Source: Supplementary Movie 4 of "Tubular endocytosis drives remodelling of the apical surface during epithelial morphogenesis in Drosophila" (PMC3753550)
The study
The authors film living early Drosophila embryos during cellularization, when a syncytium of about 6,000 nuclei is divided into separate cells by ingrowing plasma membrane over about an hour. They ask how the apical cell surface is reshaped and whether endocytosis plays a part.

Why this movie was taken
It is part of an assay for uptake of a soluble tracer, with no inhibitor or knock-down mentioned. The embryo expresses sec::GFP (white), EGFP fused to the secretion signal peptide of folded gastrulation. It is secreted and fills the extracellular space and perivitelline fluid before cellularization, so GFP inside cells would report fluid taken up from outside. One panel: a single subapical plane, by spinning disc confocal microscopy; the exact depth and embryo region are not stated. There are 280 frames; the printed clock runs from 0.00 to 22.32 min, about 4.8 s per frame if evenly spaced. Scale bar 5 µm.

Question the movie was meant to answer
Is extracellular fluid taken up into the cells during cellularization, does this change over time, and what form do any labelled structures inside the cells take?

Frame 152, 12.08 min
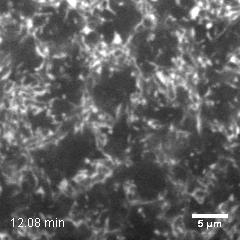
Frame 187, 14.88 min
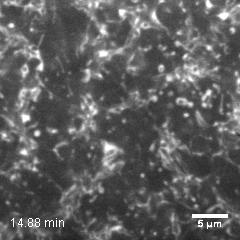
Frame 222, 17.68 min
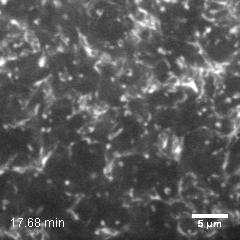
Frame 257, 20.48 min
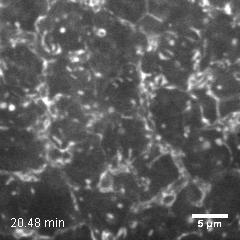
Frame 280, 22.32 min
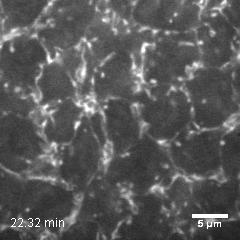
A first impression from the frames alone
A two-lobed body at 20.40 min appears as a closed ring at 20.48 min. At frame 256 the body shows two bright lobes split by a dark bar. At frame 257, about 5 s later, a ring of about 1.3 µm with a dark centre occupies the same place. My notes called it simply a ring. A fluid shell, torus or curled tubule that turned could give both views. So could an endosome containing an unlabelled inclusion, such as an engulfed surface projection. A similar split body occurs at 17.20 min (frame 216) in the upper-left domains, and a hollow body near the left border at 14.64 min (frame 184) is still hollow, though more angular, at 14.88 min. Recurrence makes a single bad image less likely, but two adjacent vesicles or focus could still produce the change.

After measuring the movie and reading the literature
A fluid-filled tubule may curl into a ring
Once in this movie, in one fly-embryo cell, a thin bent tube of swallowed fluid seems to shorten, thicken and round up within about 35 seconds into a small body seen first as two bars and then as a ring, though a single optical plane cannot prove that the ring is the curled tube.

During cellularization the fly embryo takes up fluid and surface membrane through apical tubules, and the secreted GFP in this movie marks that fluid. The first reader picked out one body with two lobes in frame 256 that is a ring in frame 257.

Both images are real. The lobes are about 0.7 µm apart. Less than a pixel away, 4.8 s later, a closed but uneven ring about 1.3 µm across has a centre at 57 grey levels and a weakest rim at 77.

The useful part comes before. A thin U-shaped tubule occupies the spot in frames 250-252, then becomes a V, wedge, thick cup, two bars and ring, and leaves the plane by frame 258. Between frames 252 and 255 length falls from 4.6 to 1.5 µm and width doubles while area holds. I favour a tubule or flattened cup closing on itself, seen edge-on and then face-on, at about 0.55. That is inference. Three-dimensional imaging and a membrane marker are needed and absent, and signal that doubles and vanishes could reflect movement through focus.

Several measurements count against it. Only 1 of 13 isolated rings has such a series. Random spots and rods give as many single-frame rings as the movie (15 against 13), and two-spot fits were slightly better than ring fits in both frames. Compact bodies follow elongated ones more often than they precede them (11 against 4 of 83), but without repeats and two-way cases this is 8 against 2, too few to settle direction. The frame 184 body goes from ball to ring to tubule. In favour, 12 rings persist to the next frame against 3.7 expected from jittered data, a clean ring stands at frames 188-189, and the frame 216 body passes through bar, notched ring, two bars and dumbbell. So hollow fluid bodies recur, but the curling route rests on one event.

The source paper comes close. It reports that tubules bud as a whole into vacuoles, Fig. 2c-f shows tubule then solid-looking vacuole, Fig. 3i is an EM cup, and the Fig. 7 model draws C-shaped Rab5 endosomes without comment. What it does not appear to describe is the live passage from bent tubule to ring. Outside it, the nearest case is the Neurospora prevacuolar compartment, whose rings and horseshoes resolve into an open pouch. The other movies cannot test the point: they are thick side-view projections or show Rab5. The finding is a modest live illustration of a shape the authors already had in mind.

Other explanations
1. Two or more solid vesicles or tubules together, changing arrangement (about 0.22). For: two elliptical Gaussians fit frames 256 (rms 6.6 against 8.6) and 257 (12.6 against 13.6) slightly better than a modulated elliptical ring, though both fit 257 poorly; a synthetic field of random spots and rods gives as many single-frame ring hits as the movie (15 against 13 in 20 frames). Against: the ordered precursor series; 12 ring pairs persist to the next frame where frame-jittered data give a mean of 3.7, 99.8th percentile 10, though some lie in seams.
2. A tubule or sheet passing through the optical plane without real remodelling (about 0.15). For: signal doubles and then vanishes. Against: area steady in 252-255 while length falls threefold.
3. Vacuole with an engulfed unlabelled inclusion such as a surface projection (about 0.06). Open for the frame 184 body; the target's tubule series gives a simpler hole.
4. Defocused single bead, or camera/codec artefact (about 0.02). Against: neighbouring spots stay solid, no repeated frames. No bead images were available.

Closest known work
PMC3753550 (source, opened) is nearest: tubule becomes vacuole, EM cup, C-shaped endosomes in the model. Left as new: one live series in which a bent tubule seems to pass through two-bar and ring views.
PMC10124863 (opened): Neurospora prevacuolar compartments appear as rings, horseshoes and short tubes, 1-3 µm, change in seconds, soluble pigment in the rim; super-resolved as an open pouch. Differs: fungal, late (Rab7) compartment.
PMC8203412 (opened): macropinocytic cups in macrophages turn into Rab10 tubules, roughly the reverse; only loosely like the frame 184-190 body.
PMC4177991 (abstract only): Salmonella-induced double-membrane tubules enclosing cytosol.
PMC514490 (abstract only): Rabankyrin-5 on macropinosomes.

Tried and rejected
First ring detector missed the target, so its counts were discarded; a relaxed one finds frame 257 but not 256, 214 or 219 at the target spots. Its counts do not exceed a crude synthetic null (391 peaks per frame, random placement), so no claim on ring frequency over time. Ring-versus-two-spot fits leaned towards two spots. Direction of change from the time-reversal test: suggestive only. A general tubule-curls-to-vacuole claim was dropped: 1 full series. Rings in other sec::GFP movies: not a fair test; no ring search was run on the Rab5 movies.

